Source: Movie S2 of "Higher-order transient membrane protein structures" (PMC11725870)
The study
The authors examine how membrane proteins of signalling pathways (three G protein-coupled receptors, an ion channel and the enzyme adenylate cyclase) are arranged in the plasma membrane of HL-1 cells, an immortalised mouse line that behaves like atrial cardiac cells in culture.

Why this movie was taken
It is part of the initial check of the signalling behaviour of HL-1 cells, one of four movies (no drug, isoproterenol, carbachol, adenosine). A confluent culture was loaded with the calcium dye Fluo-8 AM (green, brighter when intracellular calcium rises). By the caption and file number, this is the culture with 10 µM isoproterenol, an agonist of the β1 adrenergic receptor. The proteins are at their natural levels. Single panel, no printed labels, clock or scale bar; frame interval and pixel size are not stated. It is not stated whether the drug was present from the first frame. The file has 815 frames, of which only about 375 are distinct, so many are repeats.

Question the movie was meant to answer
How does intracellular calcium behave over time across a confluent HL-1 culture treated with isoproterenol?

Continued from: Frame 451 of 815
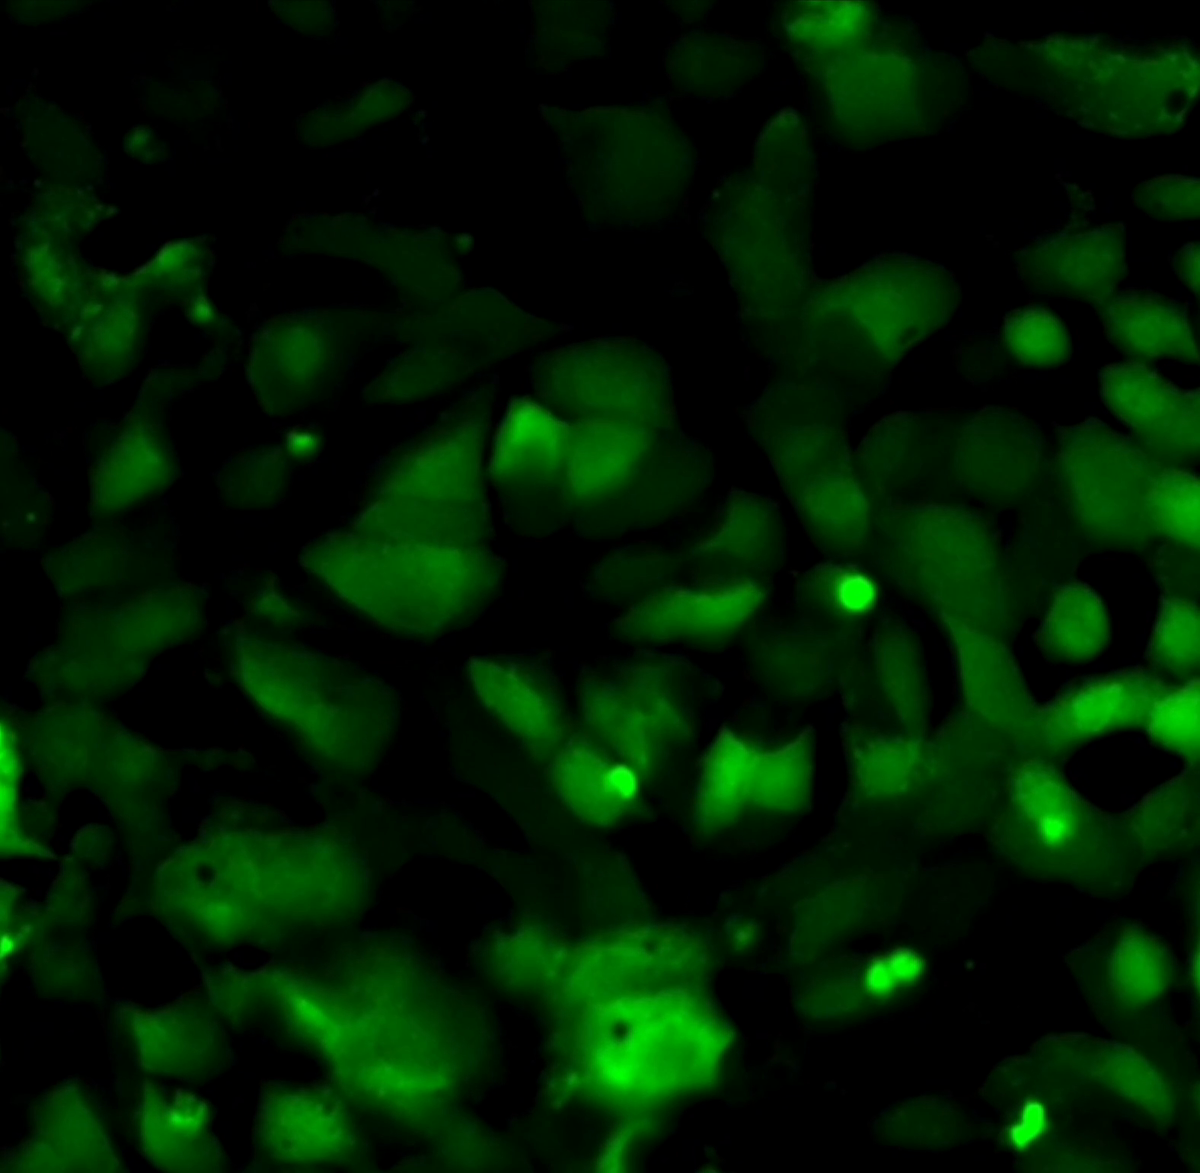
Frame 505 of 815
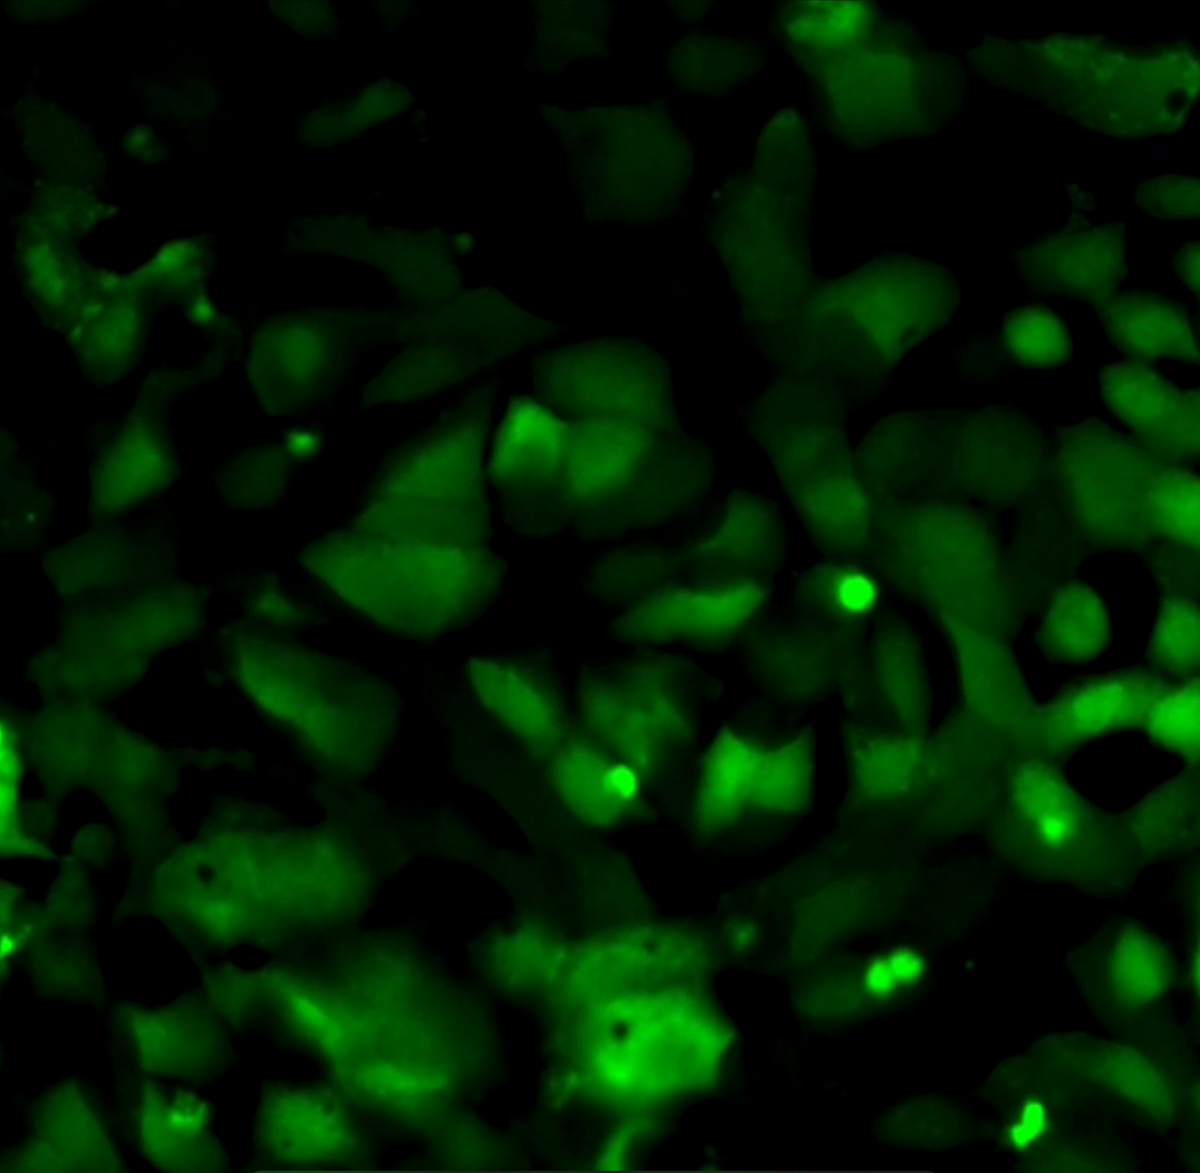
The sheet fires a ninth shared calcium rise, again 50 to 60 frames after the last, so the pacemaker continues without visible speeding or slowing. The cells clear the eighth transient until about frame 477; the rise then starts along the vacuole-bearing side by 479, covers the centre by 483 and reaches the far spread cells by 487, before fading gradually. Every beat so far has taken much the same route, as expected from one source beyond that side of the field. The thin layer around the unlabelled gap returns to nearly the same Fluo-8 signal as after the eighth release, suggesting that store refilling keeps up with release and that bleaching is slight over this span.

The dim flank of the tapered cell beside this layer brightens too, while its thick body changes less in proportion. That flank may be its own thin edge or a neighbour beneath it; a thick cell's beat is easily overlooked beside it.

Strong β-adrenergic drive can overload the store in cardiac cells and provoke extra releases between beats. None is visible here, although brief or local events could be missed.

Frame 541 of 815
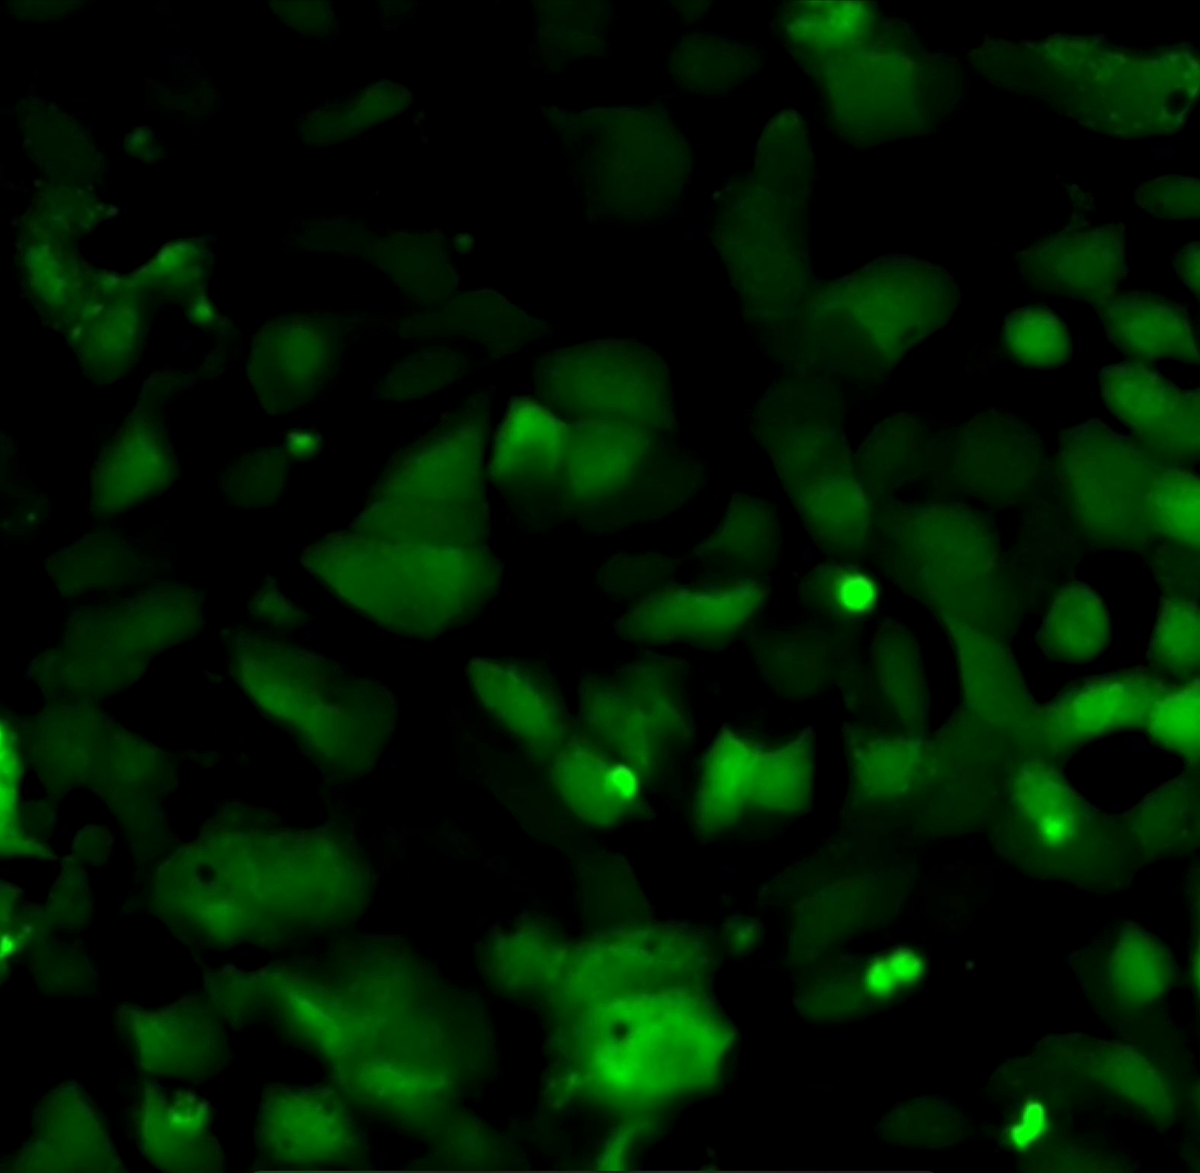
The sheet clears its ninth calcium rise and shows no new one, so this interval is all recovery. The flattened cells lose Fluo-8 signal gradually, and by the end the thin layer around the unlabelled gap is almost black. Flattened cells above and beside the central cluster fade over the same period. Each cell probably clears calcium with its own SERCA and sodium-calcium exchanger; their decays run in parallel because the wave triggers them within a few frames of each other.

The dim flanks of the bright central cells shrink from view, and their thick bodies also dim: the central cluster and the brightest vacuole-bearing cell lose roughly an eighth of their signal here. Thin cells simply lose a larger share. There is no extra release between beats.

The tenth rise is due about now by the earlier spacing, so its absence is not yet a missed beat. Thin cells have already dropped below the level from which earlier beats started, and the fade shows no plateau, so those beats began before full rest.

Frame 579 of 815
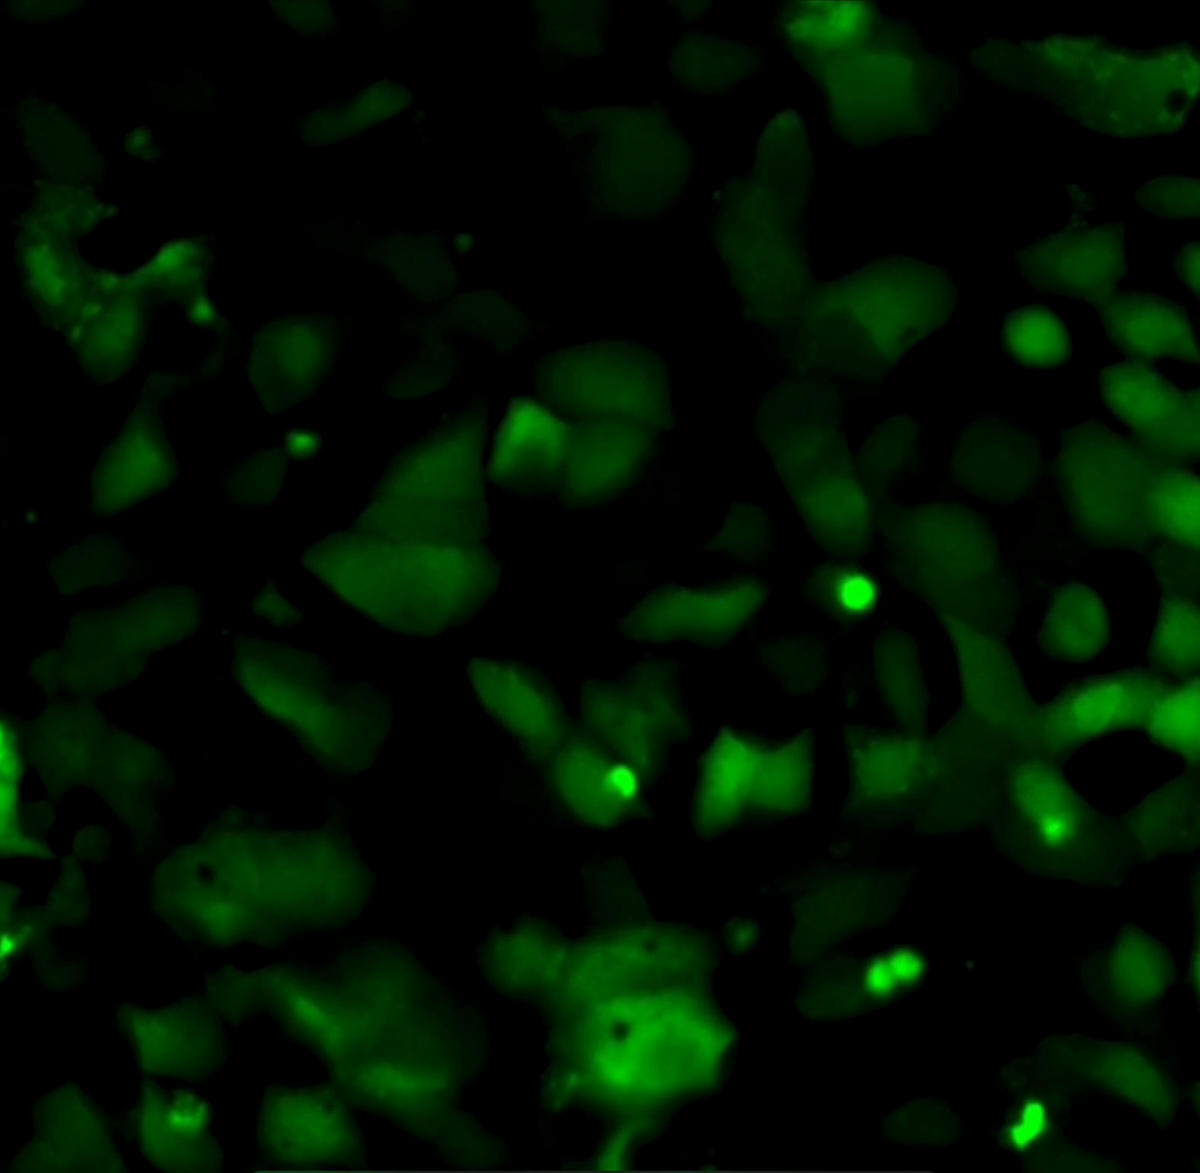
The sheet has paused: no tenth rise appears, and cells keep clearing calcium. About 100 frames have passed since the ninth upstroke, well beyond the usual 50 to 60. New images keep appearing at the same rate as before, so the pause is real and not an effect of repeated frames.

Fluo-8 signal slips away gradually, with no step upward. The thin layer around the unlabelled gap goes black and the dim flanks of the central bright cluster disappear, while the thick bodies dim with them, by roughly an eighth more. The longer quiet period lets SERCA and the sodium-calcium exchanger lower calcium further, confirming that earlier beats began before full recovery; slight bleaching could add to the dimming.

The cells pause together, and every earlier wave entered from beyond one side of the field. The likely fault is therefore a source that has slowed or stopped, or conduction that fails before reaching the field, rather than weak release in individual cells. Isoproterenol typically speeds pacemaking, so a pause is not its expected effect; the untreated culture also shows one lengthened interval, so such lapses do not require the drug.

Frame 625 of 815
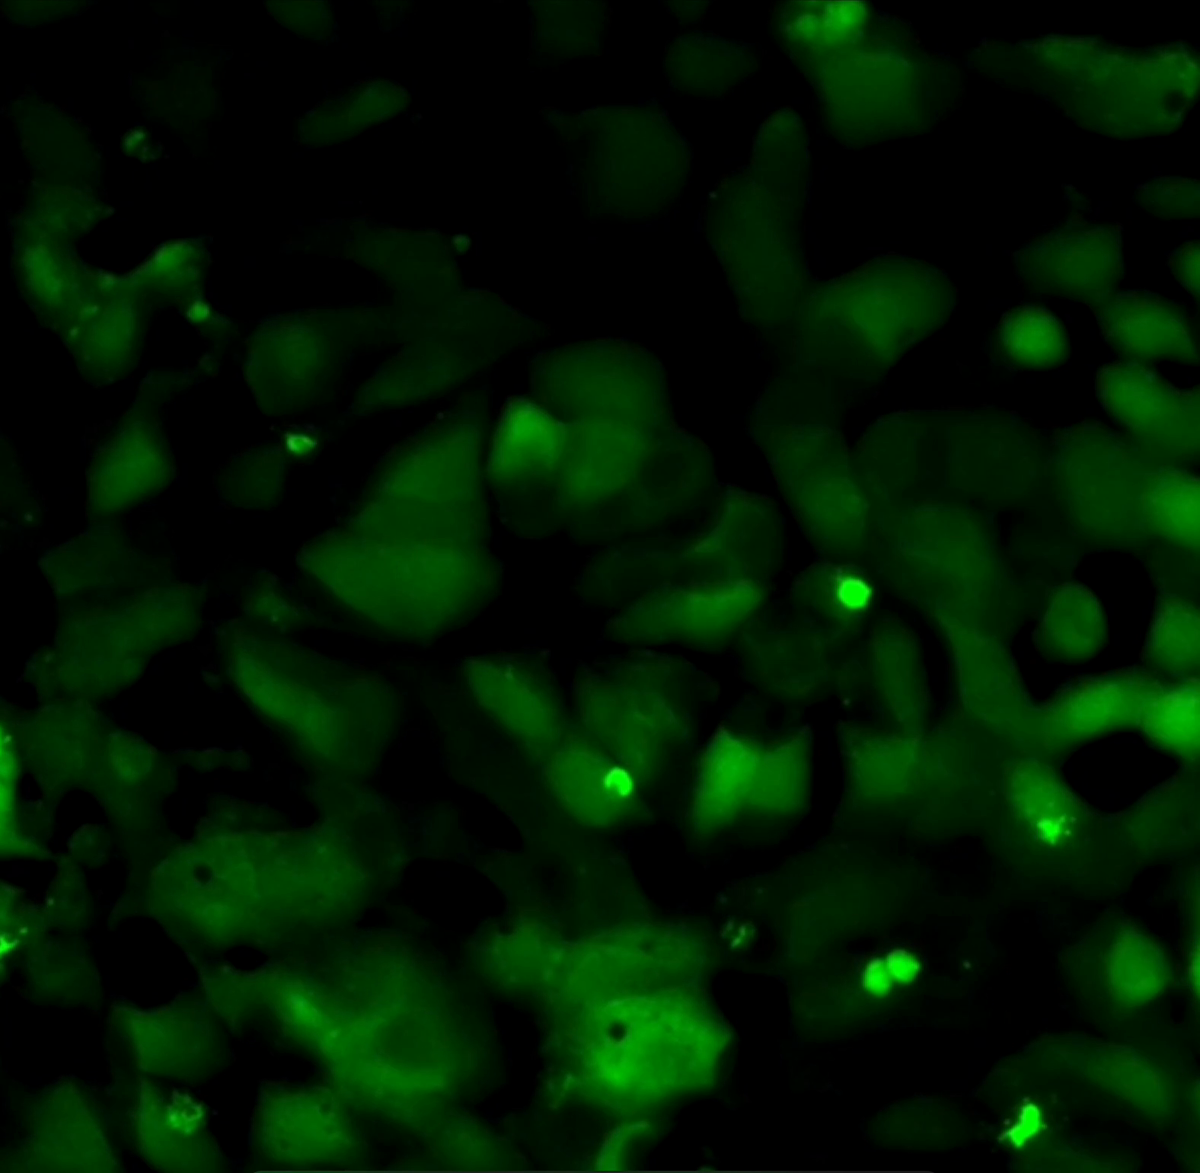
The sheet ends its pause with a tenth calcium rise, and the wave now takes a different route. Cells keep dimming until about frame 613. By frame 615 the corner around the large thick cell and the smaller vacuole-bearing cell has brightened while the far side and the opposite corner stay dim; by 619 the rise covers most of the sheet, and the last cells on the diagonally opposite side reach it by 625. The nine earlier waves advanced broadly across the whole of that side; this one runs obliquely from one corner. A different pacemaker site has probably taken over, or a block now diverts the wave from the old one. In other HL-1 cultures natural pacemakers lie at the edge of the monolayer (PMC3938655), which would also fit a source outside this field.

The gap since the ninth rise is about 136 frames, more than twice the usual spacing. After this rest the step up is larger than in recent beats although the peak is lower, so release remains strong. Focus shifted about 10 to 20 frames earlier, when debris sharpened, but the thin cells stayed dark then, so focus alone did not reveal them.

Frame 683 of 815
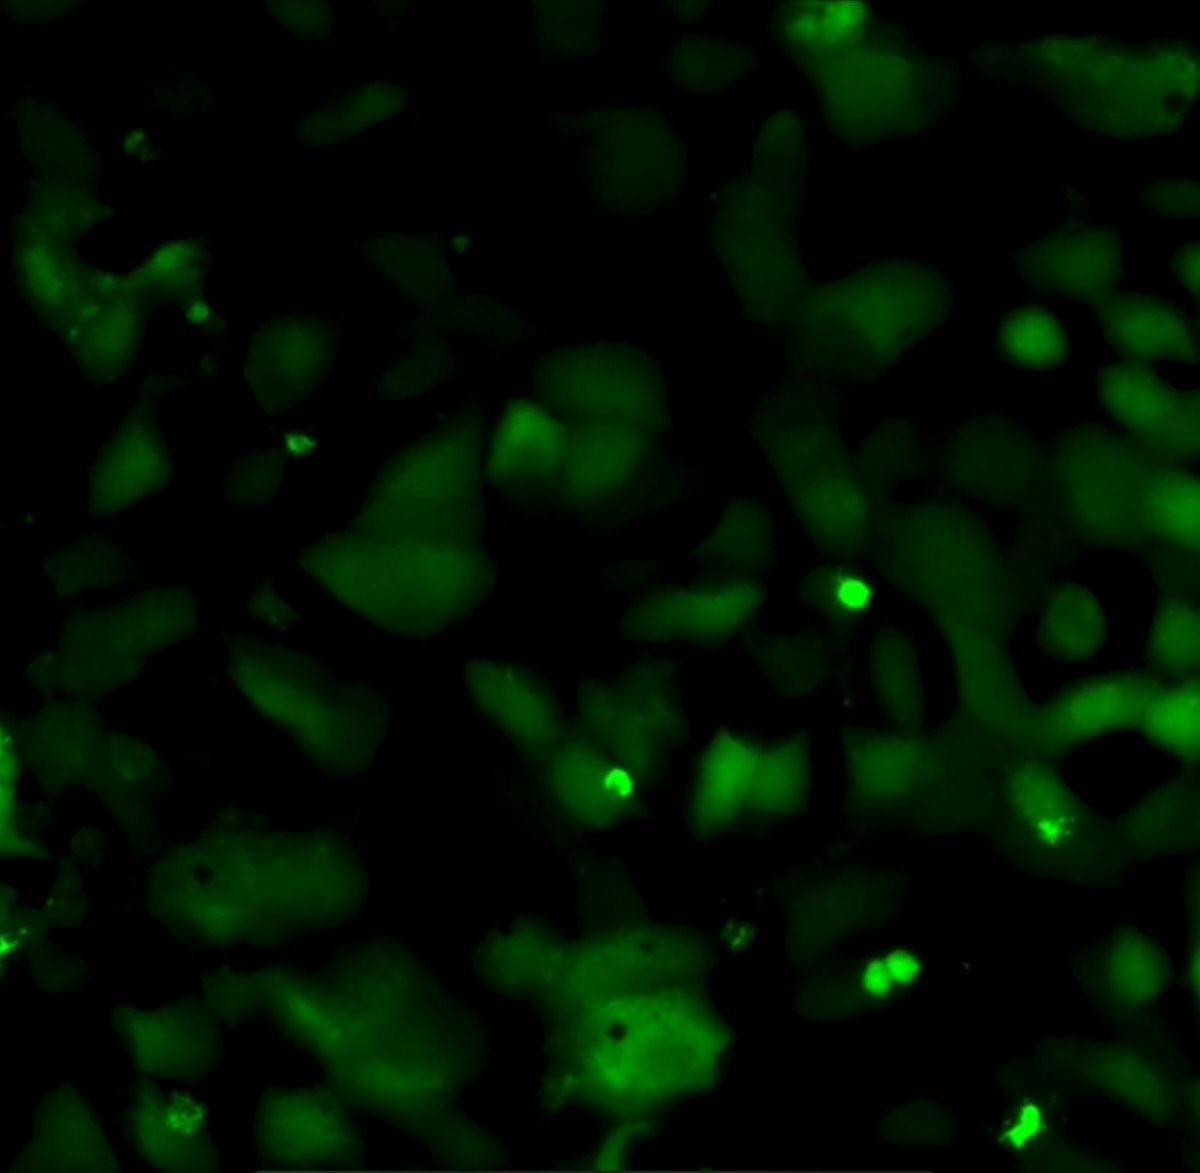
The sheet clears its tenth calcium rise and shows no eleventh. The cells lose Fluo-8 signal at a nearly steady rate, and the thin layer beneath the central cluster is nearly black by the end. As after earlier beats, SERCA and the sodium-calcium exchanger are probably removing calcium.

As the thin cells fade, several shrink to rounded or oval islands: the spread cells upper left of the cluster and a broad patch to its right both break up this way. These islands are probably nuclei. At each upstroke such rounded centres lag behind the cytoplasm around them and later hold their gain longer. In stem-cell-derived heart cells nuclear calcium also falls more slowly than cytosolic calcium, probably because it must diffuse out before being pumped away (PMC6466844); the greater thickness of the cell over its nucleus may add to the contrast.

Roughly 68 frames have passed since the tenth upstroke, beyond the earlier 50 to 60. One beat after the pause has therefore not restored the former pace, which fits a slower pacemaker now driving the sheet.

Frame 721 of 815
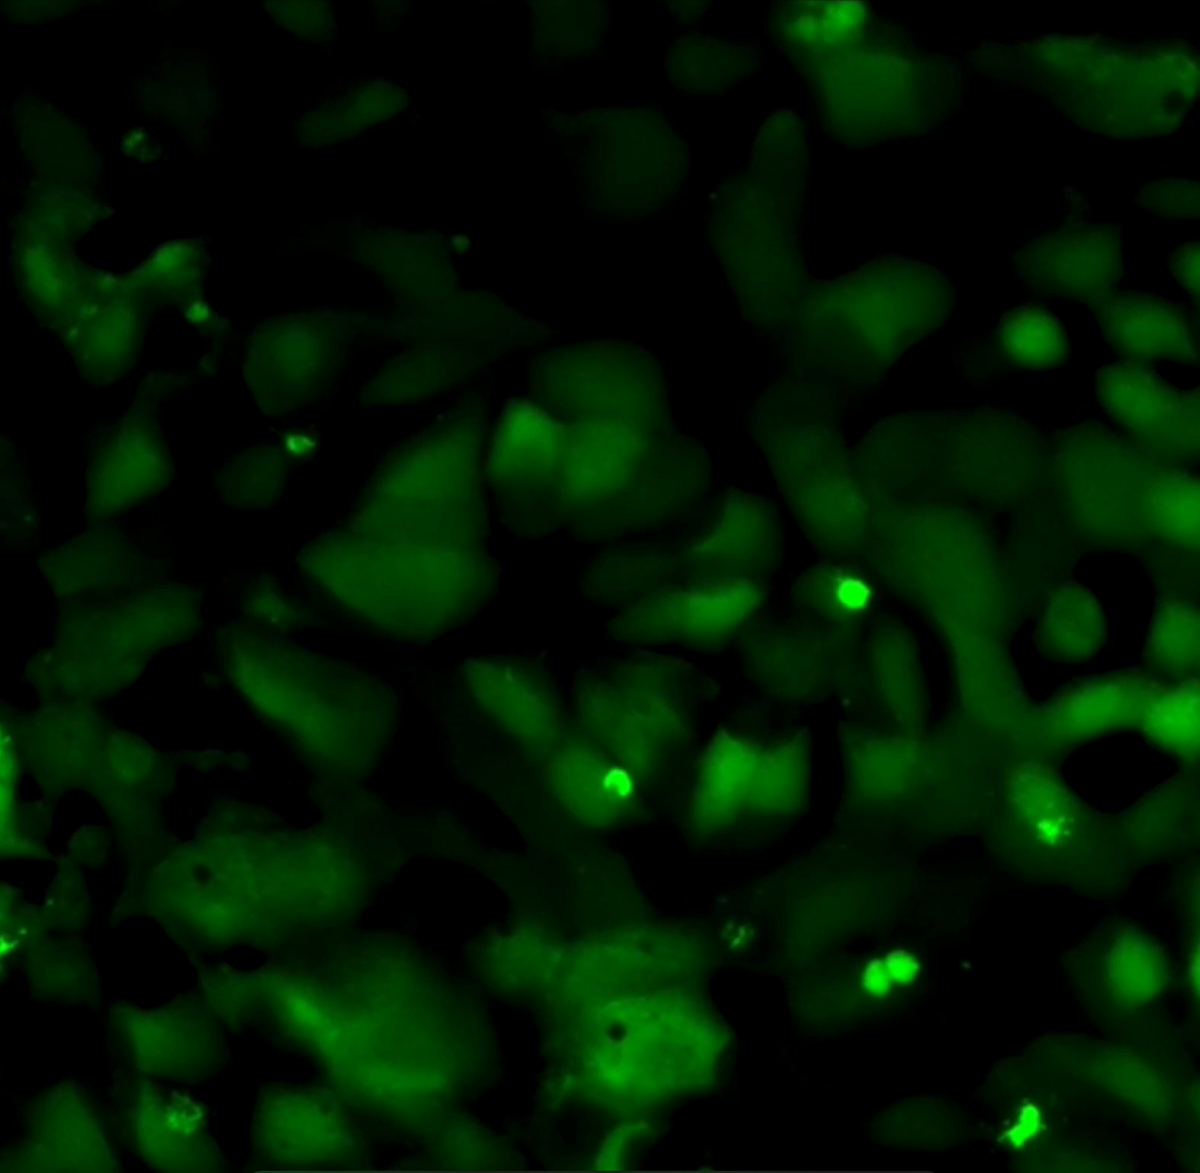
The sheet fires an eleventh shared calcium rise, about 80 frames after the tenth. That is sooner than after the pause but later than the former 50 to 60, so the rhythm has resumed at a slower pace. The wave enters from the same corner as the tenth: the large thick cell and its closest neighbours brighten by frame 693, the middle of the sheet by 699 and the diagonally opposite side by 701 to 705. Signal then fades gradually without returning to its starting level. Two successive waves from this corner favour a lasting change of pacemaker site over a single stray beat.

In the large thick cell the oblique ridge and rounded area sharpen from frame 693, while thin cells farther along are still dark. This is probably the cytoplasm rising ahead of the nucleus in a cell that fires early.

At the rise, the islands upper left of the central cluster regain tapered extensions, so they are parts of larger spread cells and most likely mark the nuclei.

